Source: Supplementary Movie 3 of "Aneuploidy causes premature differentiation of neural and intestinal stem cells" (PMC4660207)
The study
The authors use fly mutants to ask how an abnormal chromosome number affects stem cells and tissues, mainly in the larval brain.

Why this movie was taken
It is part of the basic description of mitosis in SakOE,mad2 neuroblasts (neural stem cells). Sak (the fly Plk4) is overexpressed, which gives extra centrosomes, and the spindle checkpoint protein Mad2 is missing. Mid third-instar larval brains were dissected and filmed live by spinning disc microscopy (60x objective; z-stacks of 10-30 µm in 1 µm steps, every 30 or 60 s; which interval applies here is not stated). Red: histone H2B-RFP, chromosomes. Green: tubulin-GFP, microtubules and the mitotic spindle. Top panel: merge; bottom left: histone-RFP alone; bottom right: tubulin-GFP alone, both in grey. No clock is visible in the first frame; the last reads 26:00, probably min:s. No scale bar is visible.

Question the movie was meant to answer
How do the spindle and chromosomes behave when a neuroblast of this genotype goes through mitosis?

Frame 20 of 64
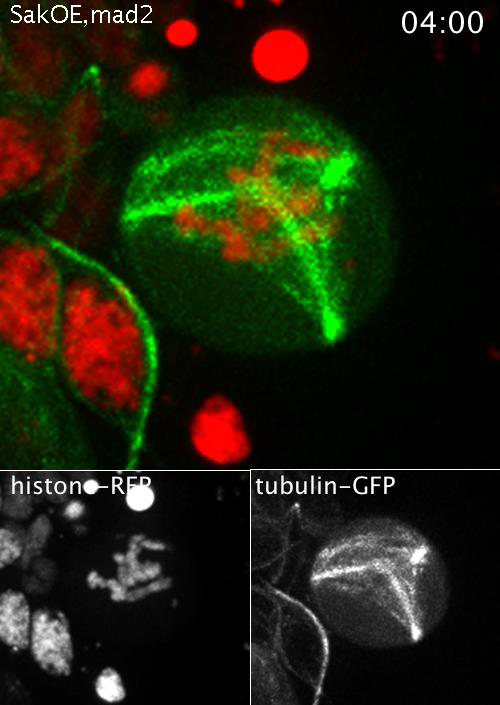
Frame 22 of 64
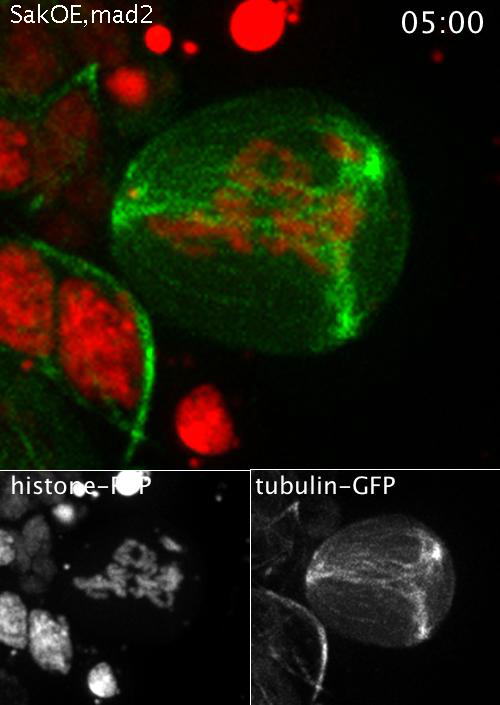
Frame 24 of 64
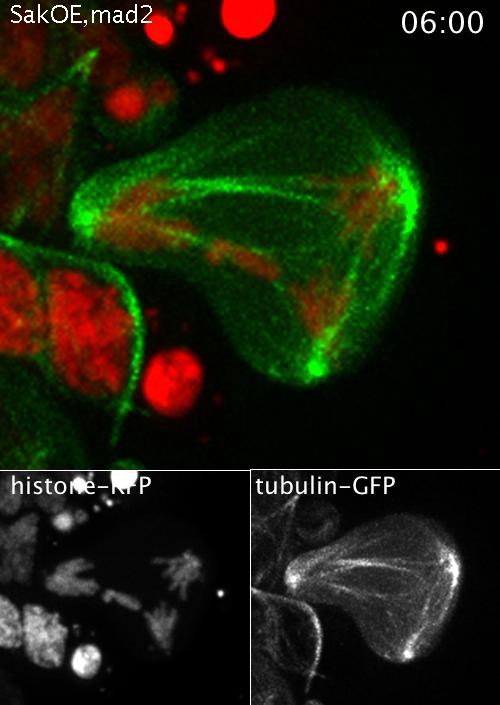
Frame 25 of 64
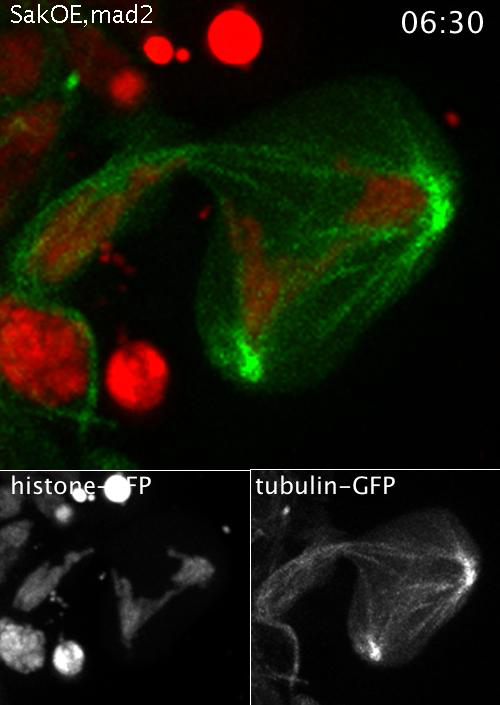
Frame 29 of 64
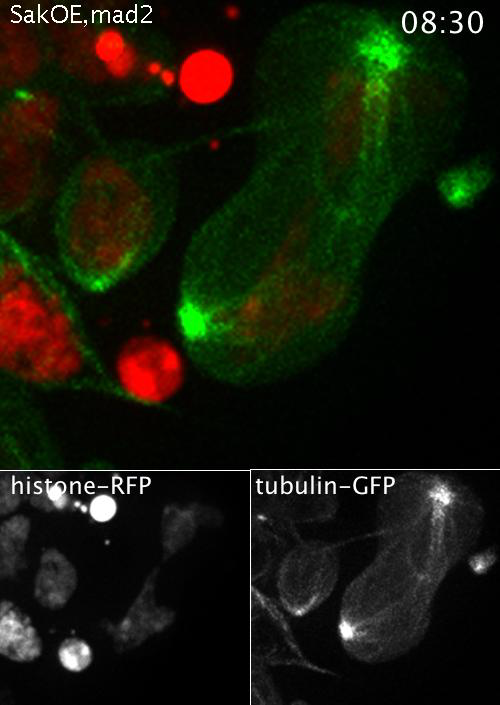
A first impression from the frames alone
The furrow that succeeds cuts off a small, daughter-sized cell next to existing small cells: polarity may choose which pole pair divides. Seen: the tripolar spindle could have been cut in several ways, but only the pole nearest the small neighbours is isolated. The product is about ganglion-mother-cell sized, and ingression is strongly one-sided. Established: fly neuroblasts have a polarity-dependent furrow pathway as well as spindle signals, and they usually bud daughters repeatedly on one side. Inference: intact cortical polarity could reinforce the furrow at the budding side, while the furrow between the other two poles has only spindle signals and fails. A rival explanation is geometric: the isolated pole faces two partner poles and so receives double midzone input.

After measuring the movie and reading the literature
Three-poled stem cell still buds one small daughter
In the one fly neural stem cell filmed with a three-poled spindle, one small daughter is pinched off and its spindle pole dims as the small side does in normal divisions, while the two poles lying close together stay in one large cell; why this happens was not tested.

First, the limits. This is 1 of 1 tripolar cell. No polarity marker, myosin, centrosome count or polarity mutant is available in these movies, so the claim that polarity chose the furrow is untested.

A neuroblast normally buds a small ganglion mother cell (GMC) and keeps a large aster in the big cell. Does this survive a tripolar spindle? Here only the left of three poles is cut off. Ingression is one-sided: the cortex between left and bottom poles collapses within 90 s while the upper side does not move. The product has 0.43-0.45 of the large cell's diameter. A furrow between the other two poles comes 2-3 min later, narrows the cell to 142 px and reopens.

Why that pole? Spacing is enough: the retained poles lie 153 px apart, against 248-258 px to the isolated one. Every pole of a triangle faces two partners, so the reader's geometric rival is better put as unequal spacing. Nearness to neighbours would occur in one case in three by chance.

Spacing may not explain the small size. A nearest-pole partition predicts 28-37% of area; the lobe takes 11-17%. The prediction falls through anaphase, however, and was not checked on a bipolar cell. The left pole's tubulin peak drops from 242 to about 90 while the others stay near saturation and lobe histone falls 5%. Small-side dimming occurs in 3 of 3 bipolar movies measured: wild type, SakOE and SakOE,mad2. That likeness is the main support for a retained neuroblast asymmetry.

Measurements against this reading: left-pole brightness varied before the drop (134-250, frames 20-24) and partly recovers to 138-182 in frames 29-31. The small-side peak in Movies 1 and 2 may sit on the midzone. Pole-wise sums give the left pole 0.43-0.46 of histone, but whole-cell sums give the daughter only 0.28-0.36. The early microtubule focus lies on the future bud side, opposite to expectation. The paper finds spindle-aPKC misalignment in this genotype. None of the five other movies has a tripolar spindle to compare.

The paper displays this cell in Fig. 1d and counts multipolar cytokinesis failures, without discussing furrow choice. The nearest opened work, PMC4544045, separates polarity and spindle furrows in bipolar neuroblasts. What is left as new is one description, not a mechanism. A test would film aPKC and myosin in many tripolar cells and score furrow choice against both pole spacing and the polarity axis.

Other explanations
1. Geometry alone (about 0.35). For: pole distances; U-B furrow 2-3 min later and weaker; lagging chromatin ending on the B side, and the paper's link of cytokinesis failure to lagging chromosomes. Against: the partition over-predicts daughter area about two-fold, with the caveats given above; it does not predict dimming at L, unless L had fewer centrosomes, which was not counted. L was as bright as U and B at frames 23-24 but dimmer at frames 21-22.

2. Cortical polarity alone selects the furrow, the reader's stronger claim (about 0.1). For: small size, one-sided ingression, dimming. Against: pole spacing already predicts the same choice; no marker; the early microtubule focus is on the wrong side.

3. Neighbours or chance (about 0.05). The pole nearest the neighbours would be picked in 1 of 3 cases by chance. Whether they are this cell's progeny is unknown.

4. Artefact. Rejected for the separation: running clock, both channels agree, cells stay apart for 19 min. Not excluded as a contributor to pole brightness: focus shifts, neighbouring tubulin, near-saturated U and B, and whole-frame dimming of green in some frames (6, 40, 53).

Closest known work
Nearest: PMC4544045 (opened). Neuroblasts use polarity-dependent and spindle-dependent cytokinesis pathways; in mud mutants they separate and a basal polar lobe forms. Same: a small lobe with a disturbed spindle. Differs: bipolar spindles, myosin imaged; no multipolar case in the passages found.

PMC5680339 (opened): apical myosin clears before basal, and spindle position and asymmetry also set daughter size. Same polarity-plus-geometry logic; no tripolar case in the passages found.

PMC6138640 (opened): neuroblasts align division with the last-born daughter, so budding beside existing daughters is known.

PMC4028831 (Cabernard 2010): not in the open collection; known only through citation.

PMC4660207 (source, opened): displays this cell and outcome.

Left as new: only the description, in 1 cell, that a tripolar neuroblast separates the far pole as a small, dim-poled daughter and keeps the close pair together. Searches returned no study of furrow choice in multipolar neuroblasts; they cover titles and abstracts only.

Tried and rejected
Automatic segmentation merged the cell with neighbours; areas use hand-drawn outlines. The chord-edge measure is invalid after separation and was replaced by waist width for U-B. Automatic centroids for the early microtubule-focus direction failed, so that direction is by eye. Linking prophase centrosomes to final poles was ambiguous. Nearness to neighbours as evidence for polarity was rejected (1 in 3 by chance, parentage unknown). The reader's 'double midzone input' was rejected as framed: every pole of a triangle faces two partners, and the difference is spacing. An even chromatin split, stated in my first draft, is narrowed: the pole-wise and whole-cell sums disagree.

